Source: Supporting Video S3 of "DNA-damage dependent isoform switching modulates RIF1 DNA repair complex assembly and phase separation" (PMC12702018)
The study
The authors compare RIF1-Long (RIF1-L) and RIF1-Short (RIF1-S), which differ by a 26-amino-acid Ser/Lys-rich cassette in the C-terminal domain (CTD). Among other tests, they express GFP-tagged CTD fragments in cultured human cells and film the nuclear assemblies these form, which they call anisosomes.

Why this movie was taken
It comes from a photobleaching (FRAP) experiment and is used to illustrate the form of the assemblies. The construct is GFP-RIF1 CTD-L 5KQ, a variant of the long-isoform CTD; the name suggests five Lys-to-Gln changes, but the text does not describe it. Cells are live, transiently transfected U-2 OS according to the FRAP methods; the video legend does not name the line. Green is the GFP-tagged CTD, by confocal microscopy, in a single panel. Frames are 1.1 s apart, with a 2 s bleach before frame 3; the bleached spot is not marked. Scale bar 10 µm. No clock is printed.

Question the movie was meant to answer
What shapes and arrangements do the GFP assemblies take, and do they change over time?

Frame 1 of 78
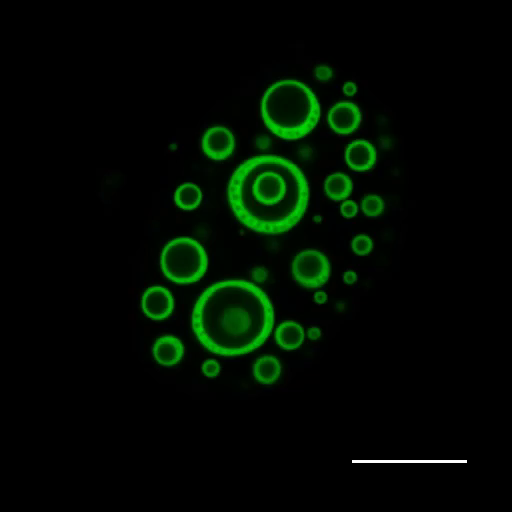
The GFP-tagged RIF1 C-terminal domain has separated from the nucleoplasm into spherical shells, the anisosomes. Full-length RIF1 helps set replication timing, partly by recruiting PP1 phosphatase, and protects stalled forks and broken DNA. This overexpressed fragment isolates the C-terminal region; if 5KQ means Lys-to-Gln, it removes positive charges and may mimic acetylation. Anisosomes were first named for TDP-43 shells, where acetylation-mimicking mutants surround a liquid chaperone-rich core, but nothing here identifies what fills the RIF1 lumens.

In this pre-bleach frame, more than twenty assemblies, from under 1 to about 7 µm across, occupy an area that fits one nucleus, with little signal between them, so most of the fragment is in the condensed phase. Their smooth, round outlines suggest surface tension, as in liquid droplets. The shells exclude GFP from their lumens and, where thickest, hold tiny dim pockets, probably trapped lumen-like material. One large anisosome encloses a complete second shell; another contains a blurred body, probably an inner assembly out of focus. Nesting could come from engulfment or internal demixing.

The coming bleach will test whether shell molecules move and exchange, which shape alone cannot show.

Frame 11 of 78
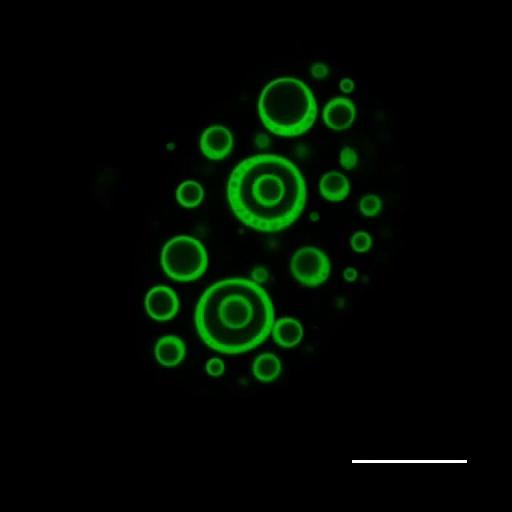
The anisosomes behave as fluid shells that merge on contact. Over about 12 s, a small anisosome docks onto a larger neighbour, its lumen briefly visible as a separate pocket, and within about 2 s the pair rounds into one sphere with a thickened wall on the docking side. A second small one merges similarly into the medium shell nearer the nuclear centre; a third disappears beside its neighbour, either fused or out of focus. Fusion could thus build thick, lopsided walls.

The bleach apparently hit one anisosome at the edge of the group. It leaves one side of the shell as a bright crescent and the rest as a very faint arc, which keeps the original outline for about 5 s. The crescent does not share its label around that arc. It shortens and thickens into a compact body about 2 µm long with no visible lumen, while the arc blurs into a weak haze beside it. So the bleached side is still there at first and then loses its shell form, and the labelled part probably retracts from it under surface tension. Laser damage is a likely cause, since the study's authors also describe unmutated fragments disintegrating after bleaching. Little labelled protein arrives from outside.

The blurred inner body noted earlier is indeed a complete shell, now in focus.

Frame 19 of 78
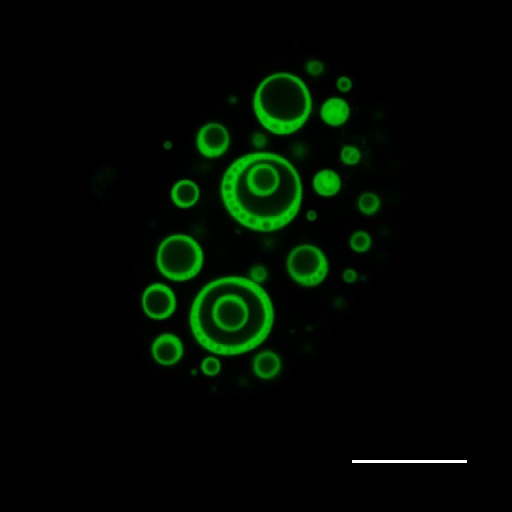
Some anisosomes now lose their lumens outright, while others keep merging. The shell beside the topmost large anisosome breaks its cavity into dark pockets and fills within about 2 s, shrinking from roughly 2.8 to 2.4 µm; one nearer the bleached body soon does the same. That shrinkage roughly matches the lost lumen volume, so the shell probably ruptured, expelled its contents and retracted into a filled droplet. A shift in focus is less likely, given the pocketed intermediate. Neither shell was visibly bleached, so lumen loss does not need a direct bleach, though imaging light could contribute.

Another small anisosome fuses with the lower nested one, whose dented wall smooths within about 2–3 s while its inner shell survives. The upper nested anisosome starts to become lopsided: its lumen shifts toward one side, where the outer wall thins from about 0.7 to 0.5 µm, while the opposite wall thickens and its pockets become larger and clearer, probably by coalescence or ripening of lumen-like material. Its inner shell wanders toward the outer wall, indicating a fluid lumen.

The bleached remnant develops small dark pockets, and the haze beside it breaks into faint grains, perhaps pieces of the damaged shell.

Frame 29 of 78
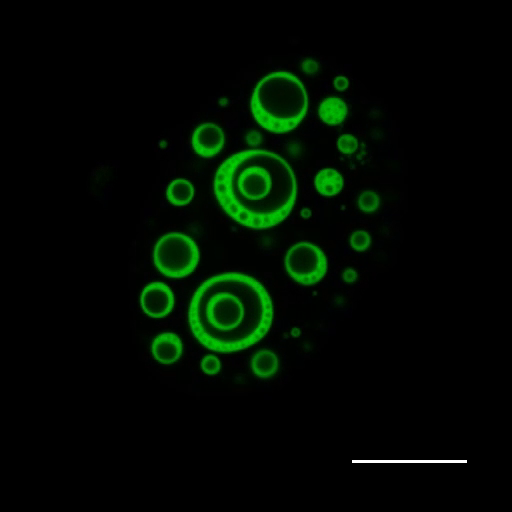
The two collapsed anisosomes are opening cavities again. Over about 11 s, their nearly uniform interiors develop several distinct round pockets, so they are filled but not rigid. Trapped lumen-like material is probably demixing inside the dense phase and ripening into vacuoles, and could in time rebuild a single lumen.

The upper nested anisosome grows steadily more lopsided. Its thin side narrows from about 0.5 to 0.35 µm and its pocketed side thickens to about 1.8 µm, while its overall diameter hardly changes, so its lumen and dense phase are being rearranged rather than growing. The inner shell moves round the lumen to lie beside the thick wall and does not return to the middle.

The small anisosome beside the lower nested shell finally fuses. After resting there for several seconds, it opens into the wall, which holds its lumen briefly as an oval pocket inside a bulge; the bulge smooths within about 2 s. Slow docking and fast rounding suggest that film rupture, rather than flow, limits fusion.

Beside the bleached remnant, the faint grains sharpen into a cluster of tiny droplets. They arise within the haze left by the bleached side, so they are probably pieces of it, or protein released from it, condensing and regaining label, although some may drift into focus.

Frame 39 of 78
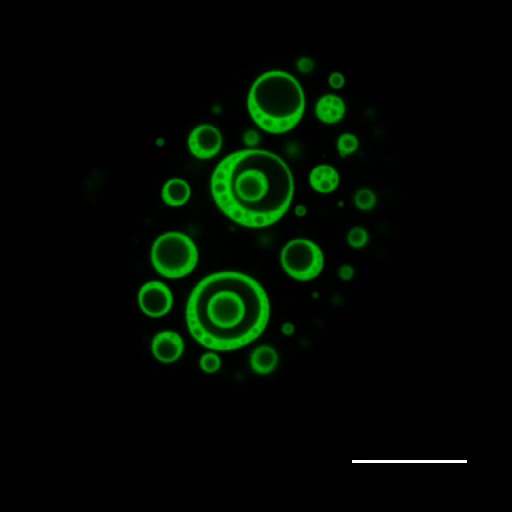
The phase-separated protein keeps coarsening, and the bleached remnant is becoming a shell again. Over about 11 s, the scattered puncta beside it dwindle to about three larger bodies and then a bump on its surface, so they are probably fluid droplets coalescing and being reabsorbed. Their number also falls and rises again between frames, so some are moving through the focal plane. The remnant's two small pockets give way to one lumen, which means its collapse was reversible.

In the two refilled anisosomes and the upper nested shell's thick wall, pockets become larger and better separated. Ripening or coalescence could both do this. The thin side of that nested shell narrows further to about 0.25 µm, near the limit of what the microscope can resolve, leaving a film between its lumen and the nucleoplasm. The medium shell near the nuclear centre loses its wall pockets from view and then shows some again, which fits turning through the focal plane.

The lower inner shell's wall turns lopsided within about 2 s, then looks even again as its lumen brightens. This fits an uneven shell tumbling freely, its thick side passing out of focus, better than two rapid reshapings.

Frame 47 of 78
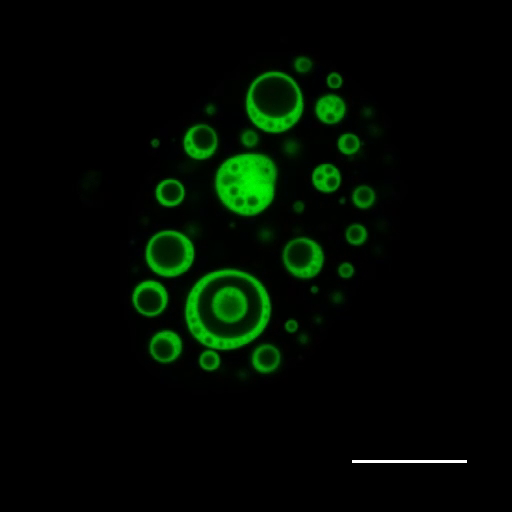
The upper nested anisosome ruptures, directly showing the failure inferred earlier from the smaller shells. Its inner shell first fades from focus; then, within about 1 s, the thin side of the outer wall opens and the inner shell appears in the gap, probably swept along by escaping lumen fluid. The tear comes in the wall that had thinned progressively to about 0.25 µm, so lopsided thinning probably prepared the break, though what finally triggered it is not seen. Surface tension likely pulls the torn rim back, and by 2 s later the thick wall has closed over most of the cavity and fused with the inner shell. The body shrinks from about 7 to 5.4 µm. Losing the visible lumen alone would leave about 6 µm, so either the cavity was wider outside the focal plane or the dense phase also compacted; its brighter signal would fit compaction. It is still notched and has a dimmer lobe where the inner shell joined, so mixing is incomplete. Wall pockets survive as sealed droplets.

The bleached remnant enlarges its lumen into a nearly smooth shell, while small droplets continue to appear and fade at its surface. The lower refilled anisosome now shows fewer, larger pockets, consistent with coalescence or ripening.

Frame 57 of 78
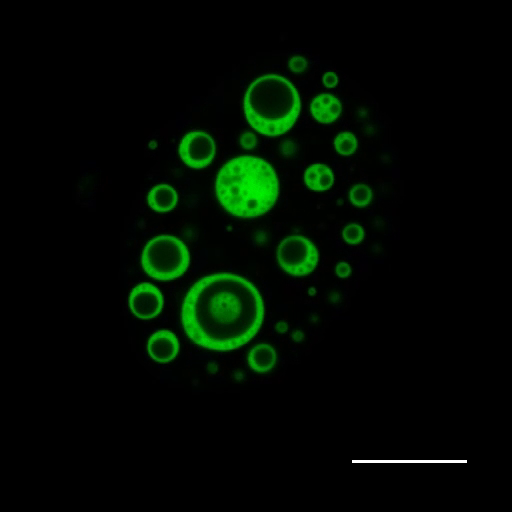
The ruptured anisosome finishes relaxing into a sphere: its notch closes within about 2 s and the dimmer lobe blends in, so the former inner and outer shells are now one fluid body. No single lumen has returned; separate pockets and a finer mottling persist, so sealed droplets clear from the dense phase far more slowly than its surface rounds.

Two more fusions follow the earlier pattern. A small shell rests below the nested anisosome for at least 5 s, then opens into its wall, and the bulge is gone about 1 s later. The medium shell at the upper left takes up a partner that probably rose from outside the focal plane; it turns teardrop-shaped, holds trapped pockets briefly, then rounds at about 3.2 µm, up from 2.9.

Just after the first fusion, the nested inner shell looks smaller, dimmer and speckled. The jolt probably moved it, exposing a pocketed wall off its equator; collapse is possible, but should have made it brighter.

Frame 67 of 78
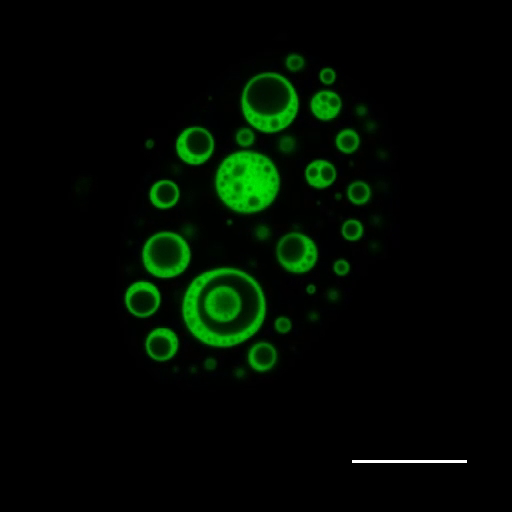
The nested anisosome's inner shell proves to be intact: its speckled disc persists until, within about 1 s, a rim and central lumen reappear and its apparent width grows from about 2.7 to 3.2 µm. This argues against the collapse considered earlier and fits a lopsided shell turning or drifting, so that its pocketed wall leaves the focal plane.

Coarsening continues at two scales. Below and beside the nested anisosome, two droplets about 1.1 µm wide come into contact and merge within about 2 s into one small shell of about 1.5 µm, roughly conserving volume. Inside the lower refilled anisosome, several pockets become two elongated ones within about 2 s, then round up, which favours coalescence over slow ripening there, although rotation could contribute.

The ruptured anisosome keeps its size while its fine mottling sharpens into many round pockets. Lumen-like material is probably still demixing or ripening inside the dense phase, where the separating protein films may delay a single lumen.

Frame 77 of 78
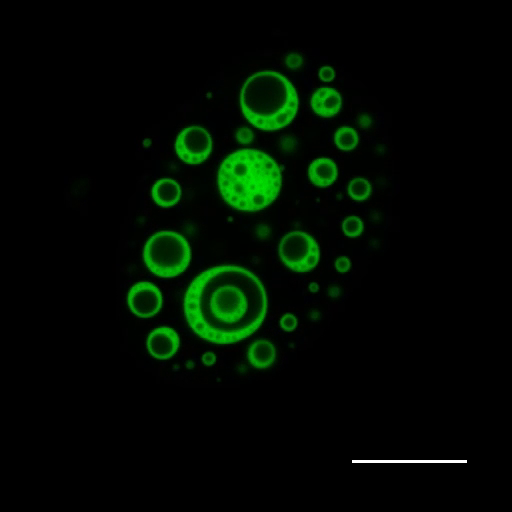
The lower refilled anisosome completes its recovery: its last two pockets, separated by a thin protein film, join within about 2 s into one lumen, while its outer diameter stays near 2.6 µm. Rupture of an internal film therefore keeps the contents inside and rebuilds a shell, whereas rupture of the outer wall apparently vents them. This supports the prediction that trapped pockets can restore a single cavity. The upper refilled anisosome is partway along the same route, with one pocket now dominant.

The ruptured anisosome still holds many sharper, larger pockets, probably because its greater volume has many more films to break. Pockets in the other thick walls also become fewer or larger.

The nested inner shell's thick side moves around its lumen within seconds without the shell breaking, strengthening the case for free tumbling. At the group's edge, two blurred droplets approach and appear to merge within about 2 s, so fusion between assemblies probably continues too.

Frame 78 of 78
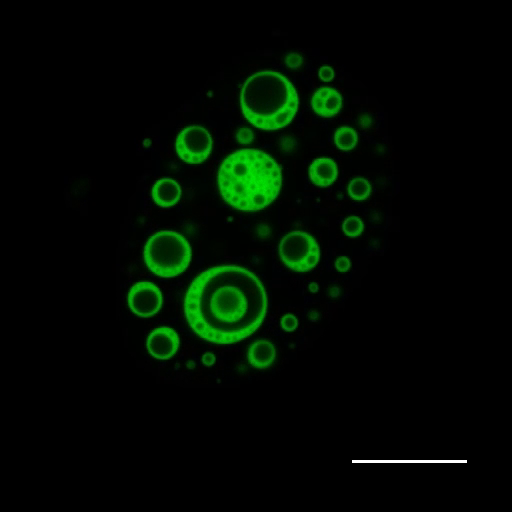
No anisosome ruptures or joins its pockets in this last 1.1 s, but the ruptured body appears to absorb one more small droplet. A droplet that was touching its surface flattens to almost nothing against the edge; it probably fused, although leaving the focal plane would look similar. The ruptured body keeps its pockets in nearly the same arrangement, the upper refilled anisosome still has one dominant pocket, and the nested inner shell stays intact with its thick side in about the same place. Since earlier fusions and film breaks each finished within about 1–2 s, this near-stillness fits long waits between fast events. The thin protein films separating lumens, pockets and neighbours probably set the pace, rather than slow flow of the dense phase.

The movie therefore ends with the CTD fragment still as shells, some thick-walled and pocketed and one nested, in a population still short of its final state. Lumen loss and reopening are not special to 5KQ, because the unmutated short and long fragments do both in the paper's companion movies. Whether 5KQ or expression level changes how often they happen remains open, and nothing here identifies the lumen contents.

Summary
GFP-RIF1 CTD-L 5KQ forms a dense liquid-like phase, arranged as shells around GFP-poor lumens. Surface tension rounds the shells, while thin protein films keep lumens, pockets and neighbours apart. Long waits therefore alternate with breaks completed in 1–2 s.

At the start, about 25 assemblies, mostly shells, fill an area fitting one nucleus. By 12 s, small shells have fused with larger ones. The bleached shell keeps a faint arc for a few seconds, then only its labelled side remains, as a compact remnant. By about 20 s, two other shells have lost their lumens. Over the first 45 s the upper nested shell becomes lopsided, its thin side narrowing from about 0.7 to 0.25 µm. It tears there at about 48 s, shrinks from about 7 to 5.4 µm, merges with its inner shell and is nearly round some 5 s later. The remnant reopens its lumen by about 45 s. One refilled body gathers its pockets into a single lumen by about 85 s; the other and the ruptured body remain pocketed. The lower nested shell survives, its inner shell apparently tumbling.

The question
The assemblies are mostly round shells under 1 to about 7 µm across. They may be thin-walled, lopsided with pocketed walls, nested or, after lumen loss, filled and multi-pocketed. They do change: shells dock and fuse, outer walls thin and break, and pockets merge into new lumens.

The movie answers clearly that several forms exist and interconvert within 90 s. Frames 1, 19, 47, 67 and 78 show this; frames 39–47 capture the rupture and 67–77 the rebuilt lumen. It answers only partly how typical this is, because it shows one group in one focal plane. The companion bleaching movies help: in single cells with the unmutated short and long fragments, unbleached shells also fill and reopen pockets or a lumen, at least seven in the short-isoform cell and three in the long. Neither of those cells shows an obvious nested shell, although the supplement says other long-isoform variants form them.

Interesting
1. Lumen loss is reversible. Outer-wall rupture apparently vents the lumen, but trapped pockets merge and can restore one. The sequence is well supported, and recurs with the unmutated fragments; venting is inferred from shrinkage. Fast 3D imaging with an inert lumen tracer would test it.

2. Neighbours rest in contact for seconds, then fuse within about 1–2 s, and the large shell thins for tens of seconds before tearing. A film or surface layer may resist contact, so fusion alone would understate fluidity. I am moderately confident, since focus can mimic contact. Optical tweezers could time docking and rounding separately; proximity labelling could seek surface proteins.

3. Shells and pockets change far from the bleach. In the short-isoform movie one filled body is already reopening before the bleach, so reopening does not need it; imaging light, heat, ageing after fusion or a cell-wide change remain possible. Compare unbleached cells at several light doses and frame intervals. The bleached shell's reshaping would also confound its FRAP curve; bleaching part of a large wall at low dose would separate exchange from retraction.

